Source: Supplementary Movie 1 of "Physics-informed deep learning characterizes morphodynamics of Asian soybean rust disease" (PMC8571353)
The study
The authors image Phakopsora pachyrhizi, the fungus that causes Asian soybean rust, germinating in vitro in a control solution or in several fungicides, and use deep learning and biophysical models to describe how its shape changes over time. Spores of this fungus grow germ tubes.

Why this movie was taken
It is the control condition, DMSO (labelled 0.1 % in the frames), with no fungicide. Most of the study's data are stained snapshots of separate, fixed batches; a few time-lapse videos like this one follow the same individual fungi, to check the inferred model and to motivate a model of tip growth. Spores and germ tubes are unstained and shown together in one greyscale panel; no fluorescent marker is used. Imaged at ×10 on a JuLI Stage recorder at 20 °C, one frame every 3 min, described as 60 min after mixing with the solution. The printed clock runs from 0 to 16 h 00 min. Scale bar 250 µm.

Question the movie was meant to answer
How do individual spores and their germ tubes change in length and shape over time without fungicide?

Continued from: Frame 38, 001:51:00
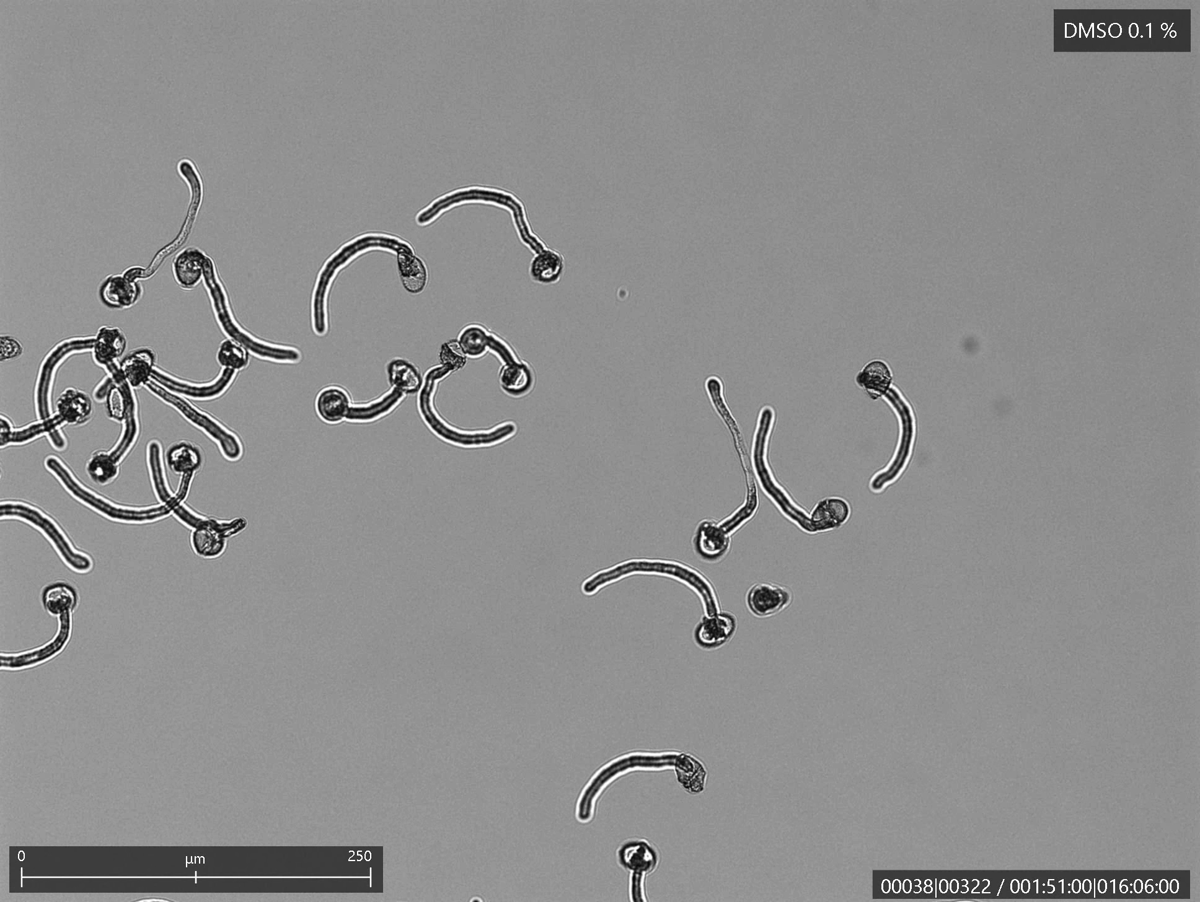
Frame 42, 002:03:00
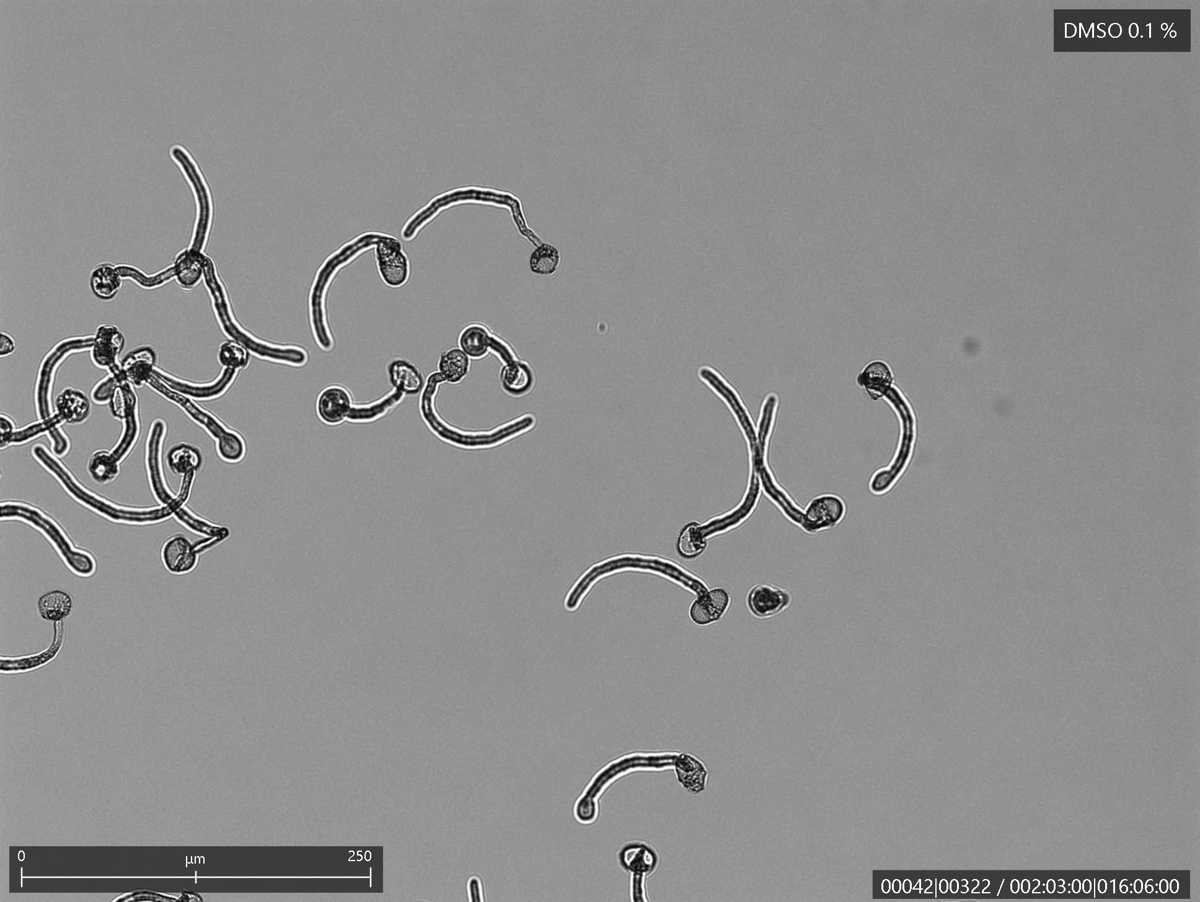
Appressorium formation becomes more common: at least three more germ tubes, at the bottom, left and right, nearly stop advancing while their tips round into bulbs. The right-hand one had slowed beforehand, supporting slowing as a prelude to swelling. The straight tube's tip is now a distinct round head, and the tube behind it looks narrower and patchily clear. Cytoplasm has probably moved into the head, although no septum is resolvable.

Other tubes keep gaining about 1 µm per minute, the longest now roughly 140–150 µm. Two tubes cross and both keep growing. The two long pale tubes regain normal width and contrast, firmly favouring tilt or focus over thinning.

Two spores pale within about 3 minutes along with the adjoining tube. Forward cytoplasm transport could do this, but so could lifting out of focus. The pale spore that had swung over its tube moves farther back and exposes a sharp fold in the emptied base, so that segment has become pliable. The late spore is unchanged.

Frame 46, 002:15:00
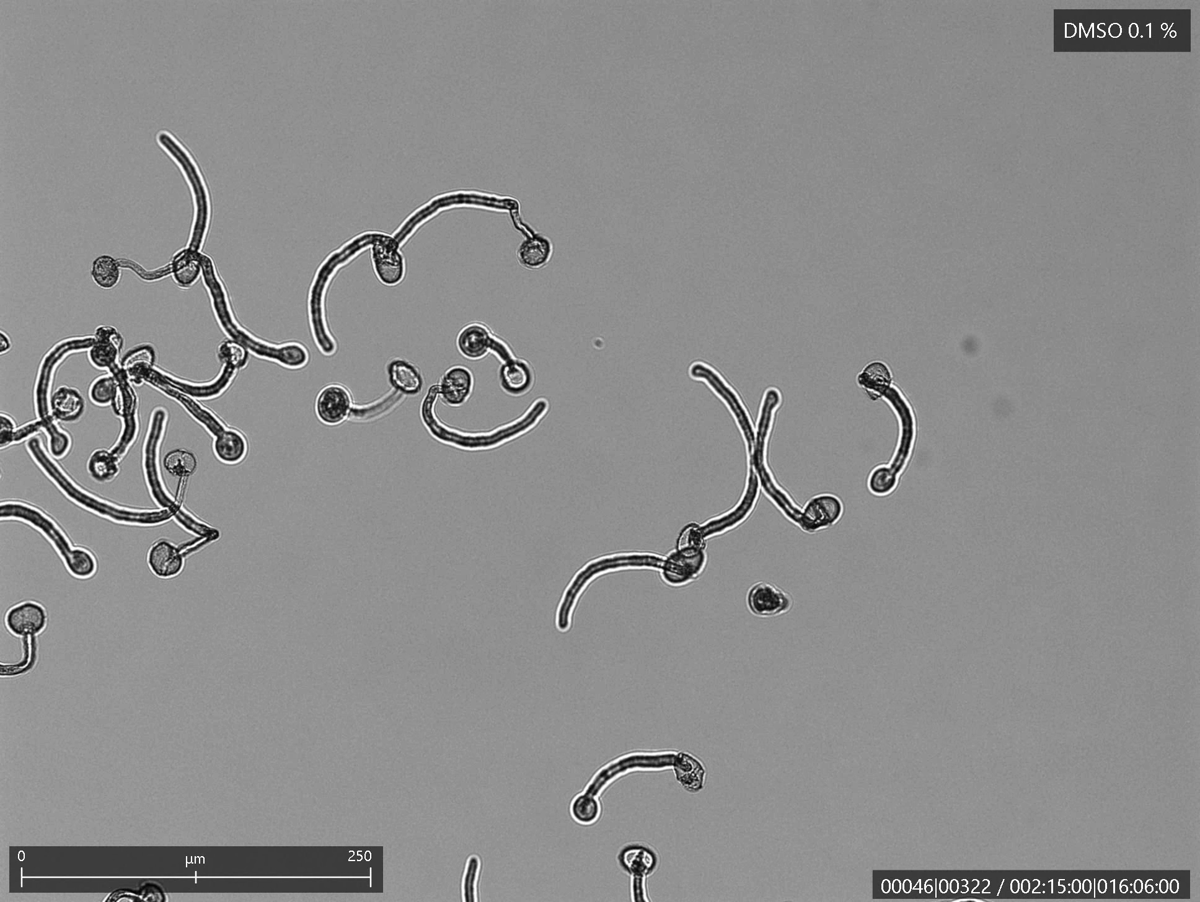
Germlings that have made appressoria are now visibly emptying behind them. In the one with the oldest, clearest head, the tube loses its dark contents in order, from the pale spore toward the swollen tip, over about 9 minutes. A faint outline remains, and only a short dark stub adjoins the dense head. Spore and head keep their contrast, so withdrawal of cytoplasm into the appressorium fits better than tilt. Vacuoles probably fill the space behind; a septum is likely but not resolved.

Two longer tubes also clear near their spores while their distal parts stay dark, so forward transport is not limited to finished appressoria. One of these now has a rounded tip, and one of the crossing tubes barely advances as its tip widens. The bulbs begun earlier at bottom and right become round heads.

Unobstructed tips elsewhere still gain about 1 µm per minute. One reaches a neighbouring spore, which hides it. The late spore is unchanged.

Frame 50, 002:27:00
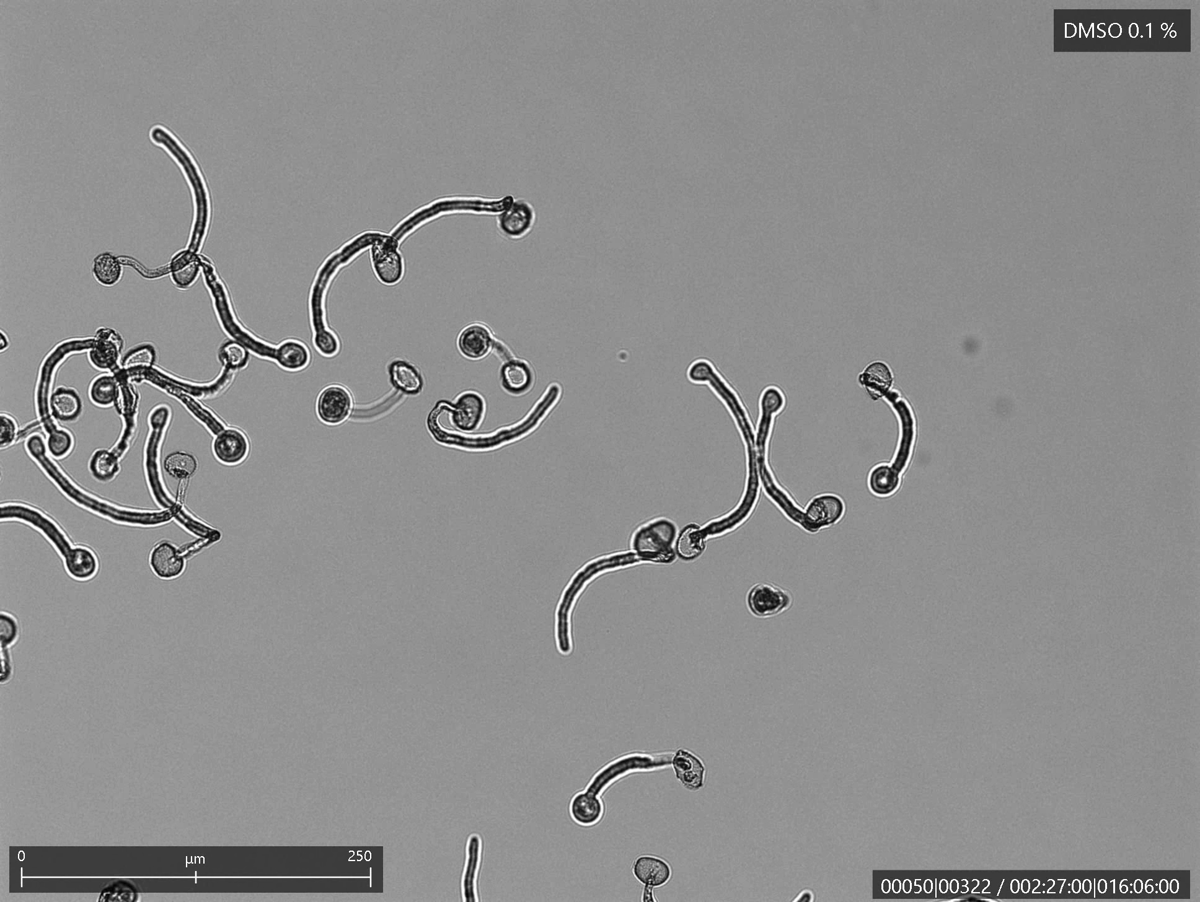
Appressorium formation has become the common fate. Tips at both ends of the crossing pair, and that of the long curved tube above centre, advance little and round into small bulbs. Two more in the crowded group begin to widen, while earlier bulbs become sharply round heads. The switch is therefore spread over more than an hour, from both short and long tubes, probably as each tip responds to surface contact.

Emptying repeats in a second short germling: its tube clears from the pale spore toward the dark head, leaving only a dark stub after 12 minutes. The same direction in two germlings strengthens the case for cytoplasm withdrawing into the appressorium. Bottom and right germlings are clearing near their spores too.

Two spores swing, and their pale tube bases fold or curl; emptied segments may be more flexible, though drift could contribute.

A few unswollen tips still gain about 1 µm per minute; the uppermost has slowed to roughly half that. The late spore is unchanged.

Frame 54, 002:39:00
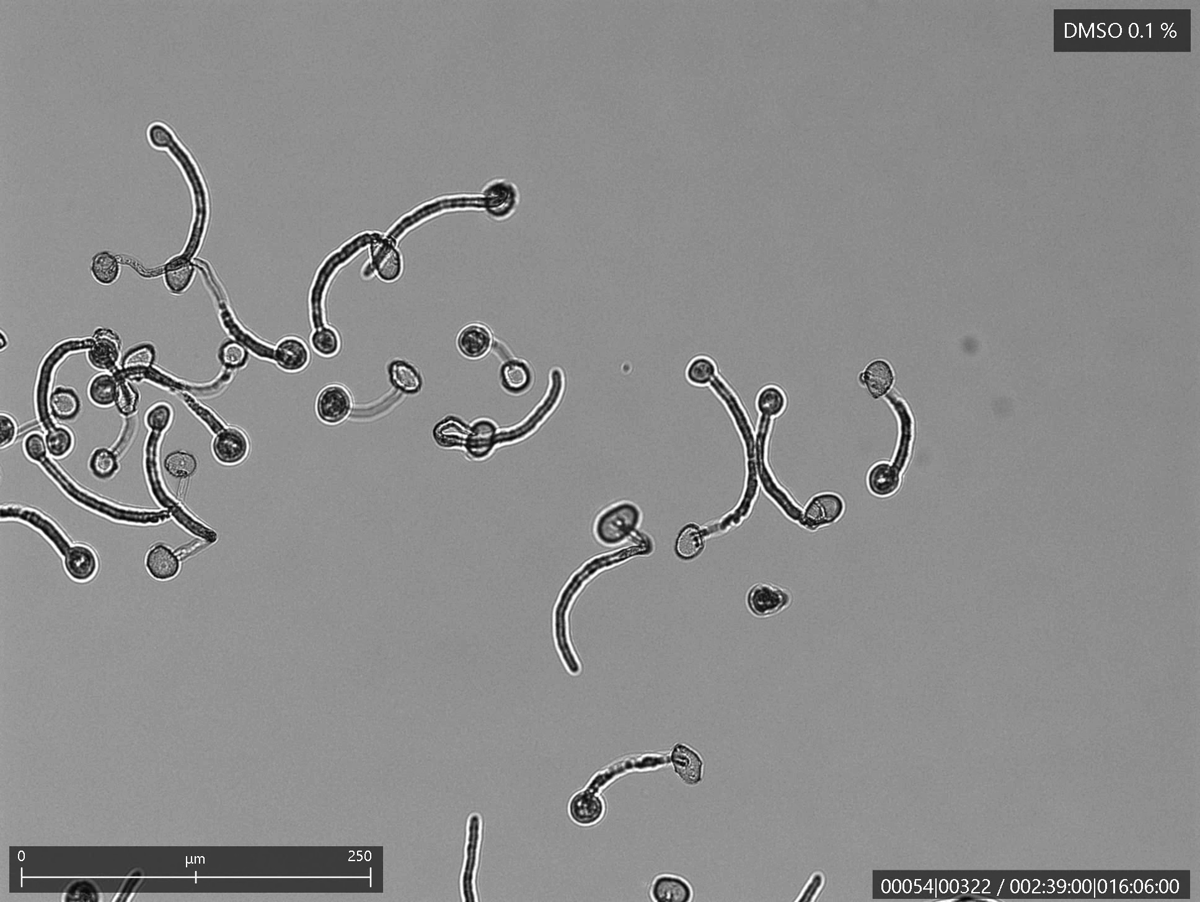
Appressorium formation has now claimed the uppermost germling: the slowed tip has stopped advancing and rounded into a bulb. Both crossing tubes now end in distinct round heads, so slowing before swelling holds again.

Emptying follows further. One of the crossing pair and the long tube that leaves the top of the crowded group toward the middle turn clear next to their spores while their distal parts stay dark, and a short tube in the crowded group clears almost entirely. The curved tube above centre, whose head is younger, is still dark throughout. In the bottom germling, the contents become lumpy and patchy as the head darkens, probably as vacuoles enlarge and the cytoplasm withdraws unevenly; this strengthens transport into the appressorium.

A few tips remain polarized at roughly 1 µm per minute. The tip hidden by a neighbouring spore emerges on its far side, so that contact neither stopped it nor triggered swelling. Two growing germlings keep advancing while their spores swing over or away, so their pale, bent bases are probably pliable. The late spore is unchanged.

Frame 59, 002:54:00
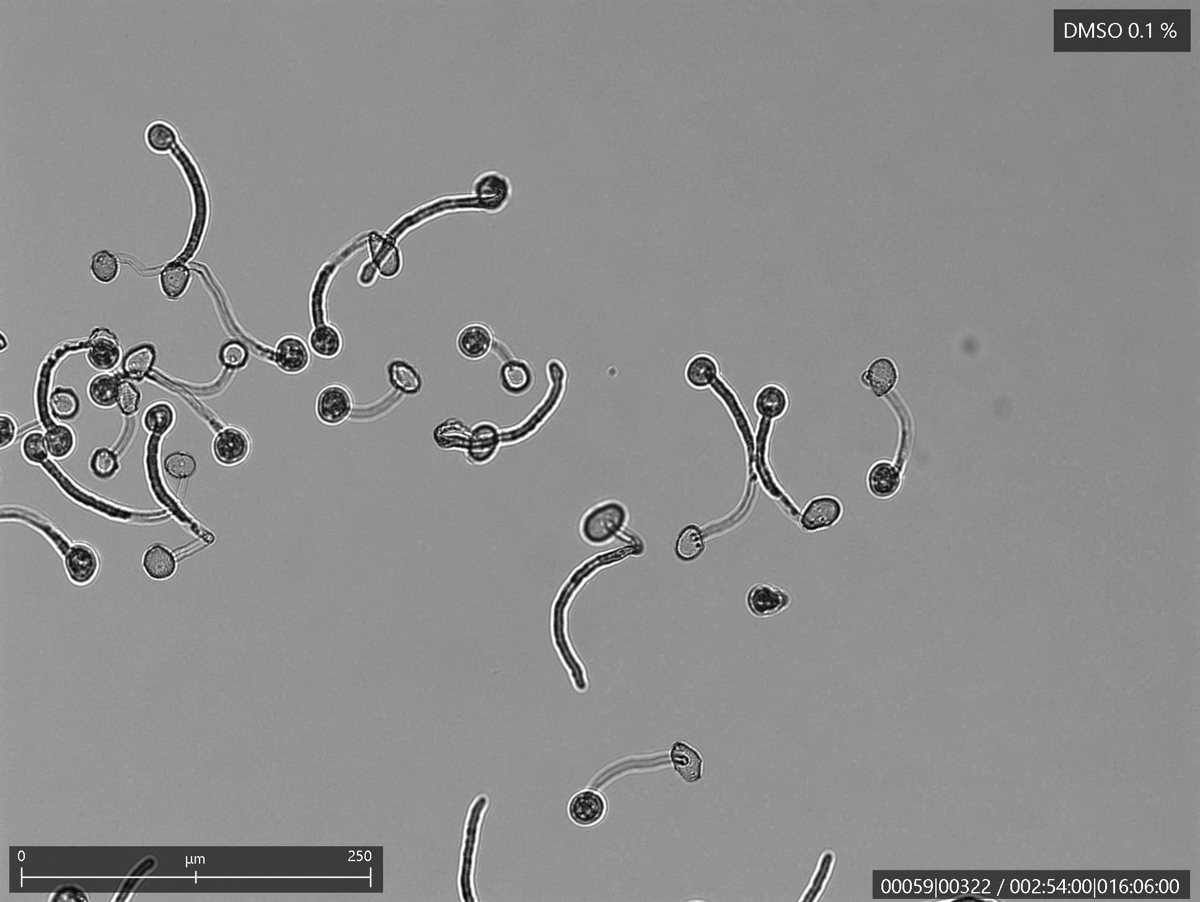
Cytoplasm withdrawal into appressoria is now the dominant process, while new tip growth dwindles. The bottom and right-hand germlings lose most of their dark tube contents within about 6–9 minutes, and the straight tube in the crowded group also clears. In the long tube that runs from the top of the crowded group toward the middle, the clearing front sweeps some 40 µm to just short of the head in 15 minutes, about 2.8 µm per minute and nearly three times as fast as tips grow. Contents are therefore moving through a finished tube, probably pushed by expanding vacuoles and carried by cytoskeletal transport. The outlines left behind keep their shape, so the walls persist.

Clearing has nearly reached the crossing point in one of the crossing pair and begun near the spore in the upper middle tube, whose head is already formed. The uppermost bulb becomes a rounder head while most of its tube stays dark, so swelling again precedes most of the emptying.

A few tips remain polarized at roughly 0.8–1 µm per minute. The tip that emerged past its neighbour's spore and the one right of the short pair have slowed and look slightly broader, perhaps starting to swell. The late spore is unchanged.

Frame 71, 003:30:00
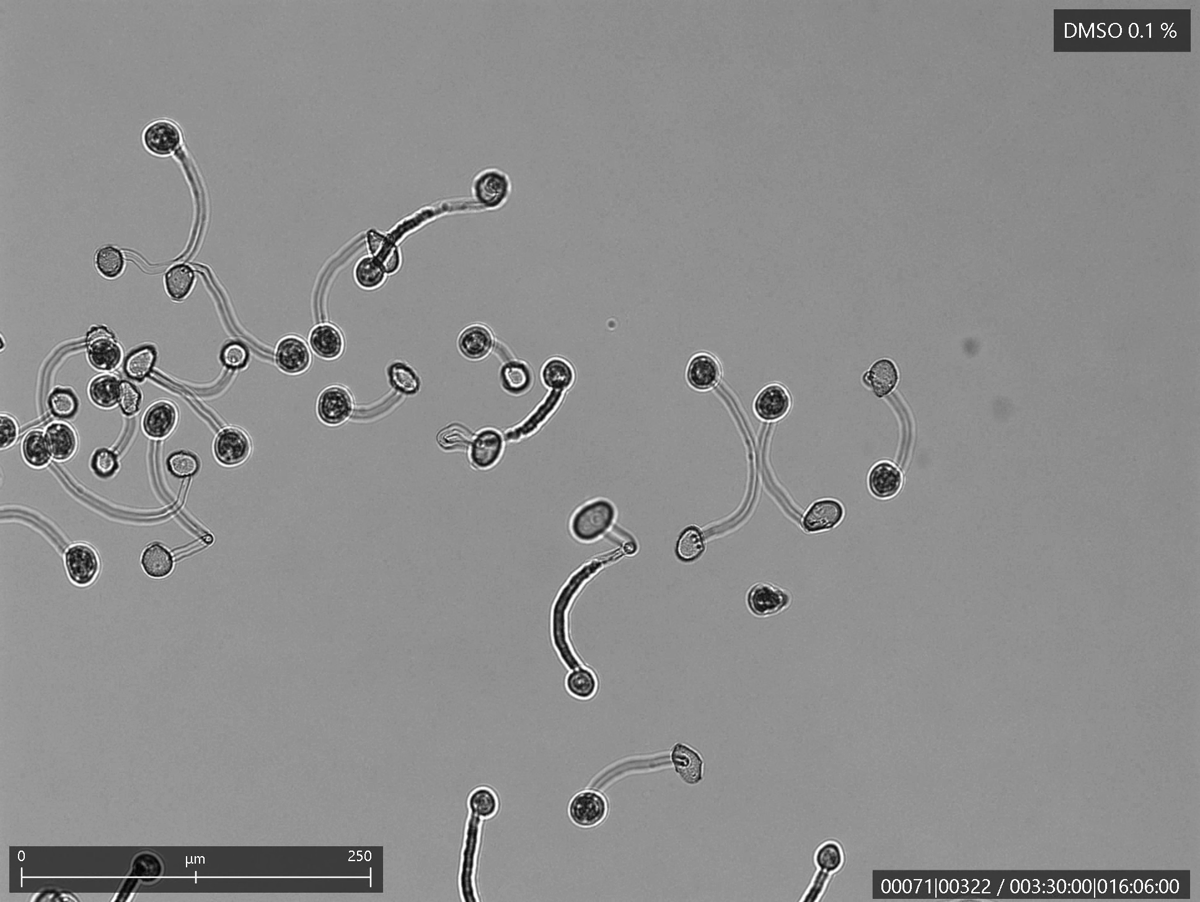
The last visible polarized tips have switched to appressorium formation, so tube elongation has essentially ended in this field. The central curved tube, the germling right of the short pair, the one emerging past its neighbour's spore and three at the lower edge all stop advancing and round into heads. The tip near that spore swells right beside it, so I can no longer exclude a delayed contact effect.

Cytoplasm withdrawal then follows. In the uppermost germling, clearing starts at the spore side at about 3:00 and covers nearly 80 µm in half an hour, about 2.6 µm per minute, coming close to the head. Other long tubes clear at similar speeds of roughly 2.5–3.5 µm per minute, so transport may be paced by a common process such as vacuole expansion. The uppermost head also enlarges and becomes densely granular, which fits filling by the arriving contents. Both crossing tubes and the long crowded tubes empty the same way. The newest germlings have dark, lumpy tubes, clearing first near the spore, so swelling again comes before most emptying.

Emptied walls keep their shape, probably behind a septum that remains unresolved. The late spore is unchanged.

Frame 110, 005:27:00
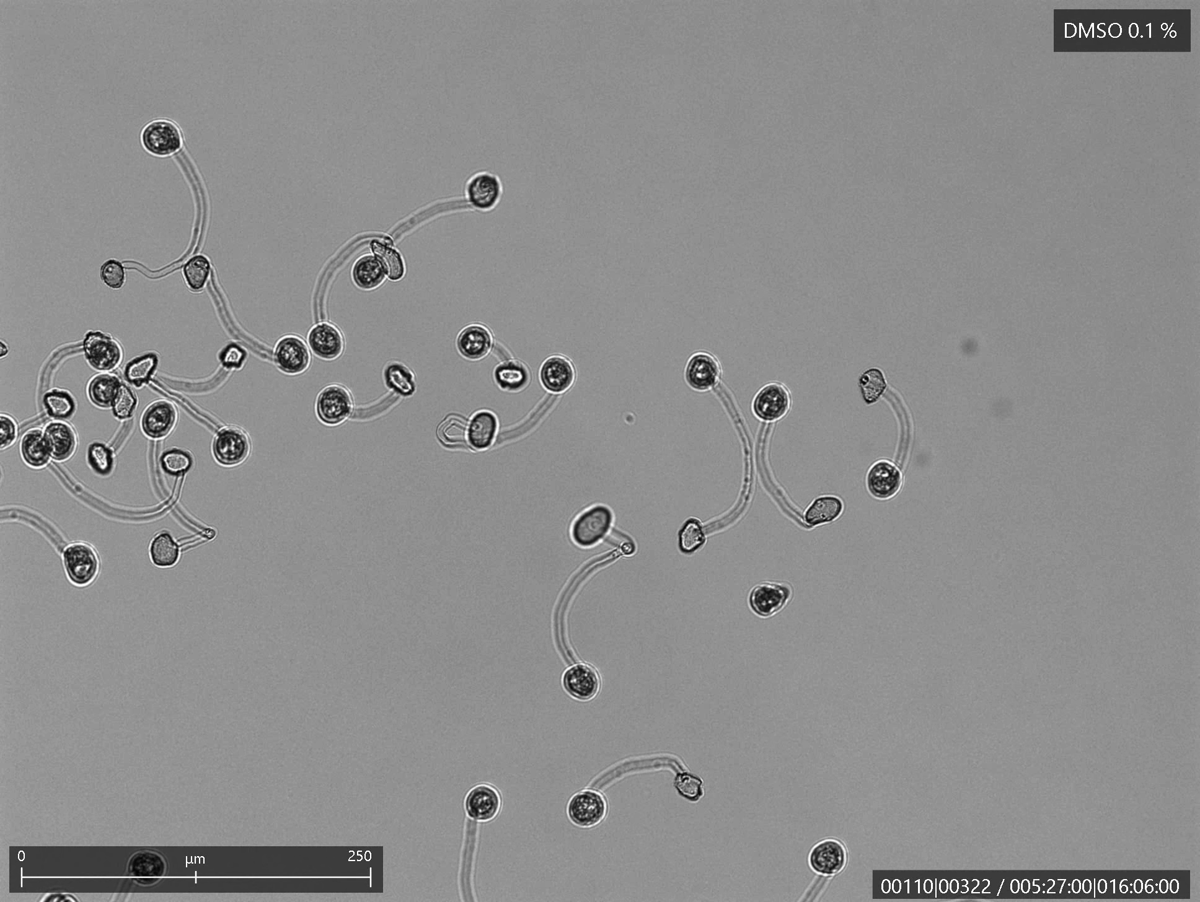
Cytoplasm transfer into the appressoria is now complete, and the germlings have reached a plateau. The last dark tubes clear toward their heads: in the central curved germling the front passes mid-tube by 3:48 and the tube is empty by 4:09, roughly the pace seen before. The youngest heads, including those at the lower edge, grow from about 18 to 22–23 µm and become coarsely granular as this material arrives. They then hold their size, so filling probably drove the expansion.

A slower change runs through the abandoned spores. Some were already angular when transfer ended, and others lose their rounded outline one after another between about 3:50 and 5:10, flattening or becoming square, while tubes and heads keep their shape. Because each body gives way after its own contents have left, turgor has probably been lost behind a septum, leaving the spore wall to buckle, though rising medium osmolarity or rotation could contribute.

No outgrowth emerges from any head, as if development waits without a host. The late spore is unchanged.

